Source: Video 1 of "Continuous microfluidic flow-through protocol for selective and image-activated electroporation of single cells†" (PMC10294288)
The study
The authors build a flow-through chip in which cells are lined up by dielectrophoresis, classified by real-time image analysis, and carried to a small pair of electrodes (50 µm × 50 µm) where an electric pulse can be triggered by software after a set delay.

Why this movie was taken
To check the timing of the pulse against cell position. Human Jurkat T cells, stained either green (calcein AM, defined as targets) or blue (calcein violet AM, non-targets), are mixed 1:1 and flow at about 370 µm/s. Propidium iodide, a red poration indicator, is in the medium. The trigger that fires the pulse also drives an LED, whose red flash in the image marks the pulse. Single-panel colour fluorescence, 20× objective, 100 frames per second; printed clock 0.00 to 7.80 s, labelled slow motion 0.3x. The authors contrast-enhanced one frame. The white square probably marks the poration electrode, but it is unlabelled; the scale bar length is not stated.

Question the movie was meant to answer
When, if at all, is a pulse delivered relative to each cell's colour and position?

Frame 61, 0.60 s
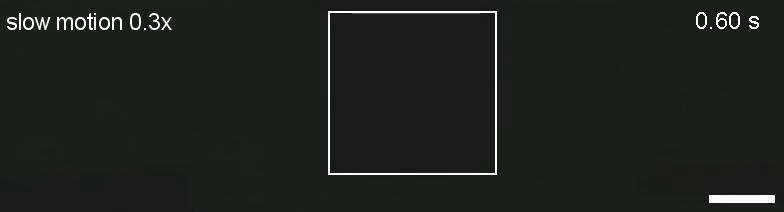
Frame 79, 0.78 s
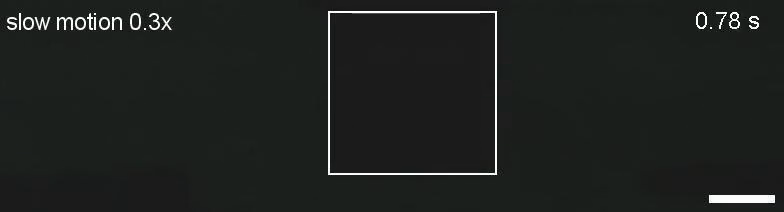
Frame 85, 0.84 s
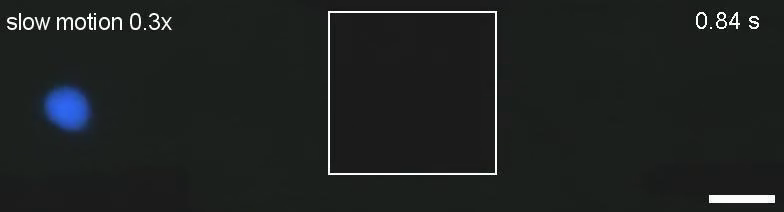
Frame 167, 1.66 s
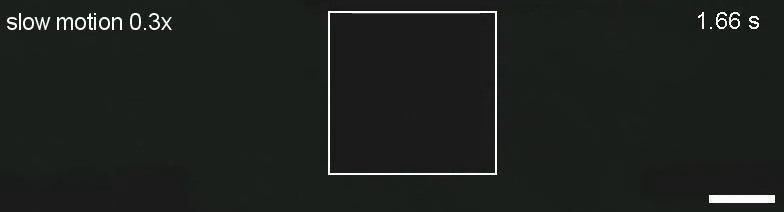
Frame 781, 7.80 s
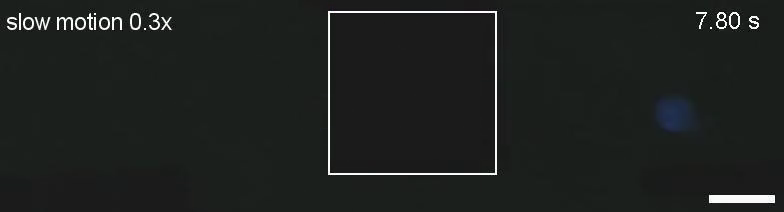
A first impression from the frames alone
A slow target is pulsed at the electrode rim because the delay is fixed in time, not in distance. Seen: this target moves at about 320 µm/s. It is only about 5 µm past the upstream edge at its flash, with its calcein glow still visible there; the other five are about 22–28 µm past the edge. In the kymograph it reaches the downstream sampling line about 0.25 s after its flash, against about 0.10–0.12 s for the others. Inference: all six fit a delay of about 0.1 s from a detection point about 25 µm upstream. A slow Jurkat cell would then be pulsed in the fringing field, part of its membrane outside the gap, so its peak membrane voltage and pore distribution may differ from a centred cell. Selectivity could be perfect while the electrical dose varies with each cell's streamline.

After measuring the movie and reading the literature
Slow cell gets its pulse at electrode rim
In this movie one slow target cell of six has reached only the edge of the electrode when its pulse fires, while the five faster ones are near the middle, most likely because the machine waits the same time for every cell whatever its speed.

The device should pulse each green Jurkat cell while it lies between two small electrodes. The electrode hides the cell, so its position at the pulse must be inferred from views before and after. I tracked all six pulsed cells. Five of six were about 21-32 um past the upstream edge at the flash, near mid-electrode; one of six, the fifth, was only 5-6 um in. Its glow is visible at the rim in its own flash frame and in none of the other five. The observation is right.

The cell is truly slow: in the same frames the previous target moves 36 px per step and this one 22. The printed clock is suspect. Of 145 steps, 13 are two-thirds of normal and one is 1.6 times, as if one shown step were three camera frames. That reading gives about 323-376 um/s for the five, as in the paper's 370, and 223 um/s for the slow one. Positions and relative speeds hardly change.

The cause is not shown. With one slow target, and no record of when each trigger was sent, a line of position against speed cannot be tested; the five fast cells alone give none. Traced back, the slow cell rejoins the others about 105-165 ms before the flash on the corrected clock, some 13-35 um upstream, but any lagging slow cell must do so somewhere. At the paper's stated 75 ms it is still behind (z = -2.1), so extra latency must be assumed. What makes a fixed wait the likeliest account is the paper itself: detection at a certain distance and a delay set once and kept constant. An early trigger for this one cell remains possible.

The dose inference is untested. The cell's rear is about level with the rim. A simple field model gives about 14% less mean field if the cell is at mid-height, but an unchanged mean with local values of 0.77-1.40 if it is near a wall. A wall position is suggested by the relation of speed to lateral position in 11 cells and by poor sharpness, but height was not measured, and neither was poration.

No figure or text in the paper gives position at the pulse; it says each cell is treated in the same way. Speed differences between z-planes as a timing error are already recognised in image-based sorting. What is left is one measured instance in electroporation: a modest engineering caveat to the claim of uniform treatment.

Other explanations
1) Early or jittering trigger for this one cell (about 0.15). For: software chain, n = 1; the previous target's flash (547) fires as this cell enters the view; and z = -2.1 at the stated 75 ms. Against: a common wait of 105-165 ms explains it without a special event; no other flash is grossly misplaced (0 of 5).
2) Frame-timing or clock artefact (under 0.02). Timing faults are real (14 of 145 steps), but two cells in the same frames differ in speed and the glow is in the flash frame itself; correction leaves the cell at 6 um.
3) Flow drift as the reason this cell is slow (about 0.03). The neighbouring fast target is in view at the same time.
4) Altered poration of this cell: cannot tell; no propidium readout per cell and the model leaves even the sign open.

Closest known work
PMC9844123 (passages opened), nearest: image-based acoustic sorter with a 1 ms delay between detection and actuation; says cells in different z-planes flow at different speeds, that this could lower sorting efficiency for small particles, and that real-time velocity could set the actuation time. Same principle; it is sorting, and no position at actuation appeared in the passages read.
PMC7698501 (passages opened): says only mean velocities had been used for sort timing and offers a per-particle velocity measurement. Same problem, different actuator.
PMC12384192 (passages opened): three monitoring points to cope with velocity variation. Same problem, partial remedy.
PMC10294288 (source, read): fixed delay stated, consequence not shown.
Left as new: one measured instance, 1 of 6, in image-triggered electroporation. Searches gave no electroporation paper whose title or opening reports pulse position against cell speed.

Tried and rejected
Straight line of position against speed: carried by one cell, unstable without it. My first back-tracing z of -9 at the flash: weakened to -4.4 after timing correction. Back-tracing as proof of the mechanism: dropped, since a lagging slow cell must meet the others somewhere. A bare 75 ms delay: does not fit without added latency (z = -2.1). Pure clock explanation: rejected. Glow in the other flash frames: absent in 5 of 5. Strong underdosing at the rim: not supported; at most about 14% lower mean field at mid-height, none near a wall (model ignores the cell and the third dimension). A large part of the membrane outside the gap: not supported. Not possible here: the true trigger time, cell height, propidium uptake of this cell, more slow targets. Even-numbered frames were not available, so flash time is good to one kept step.

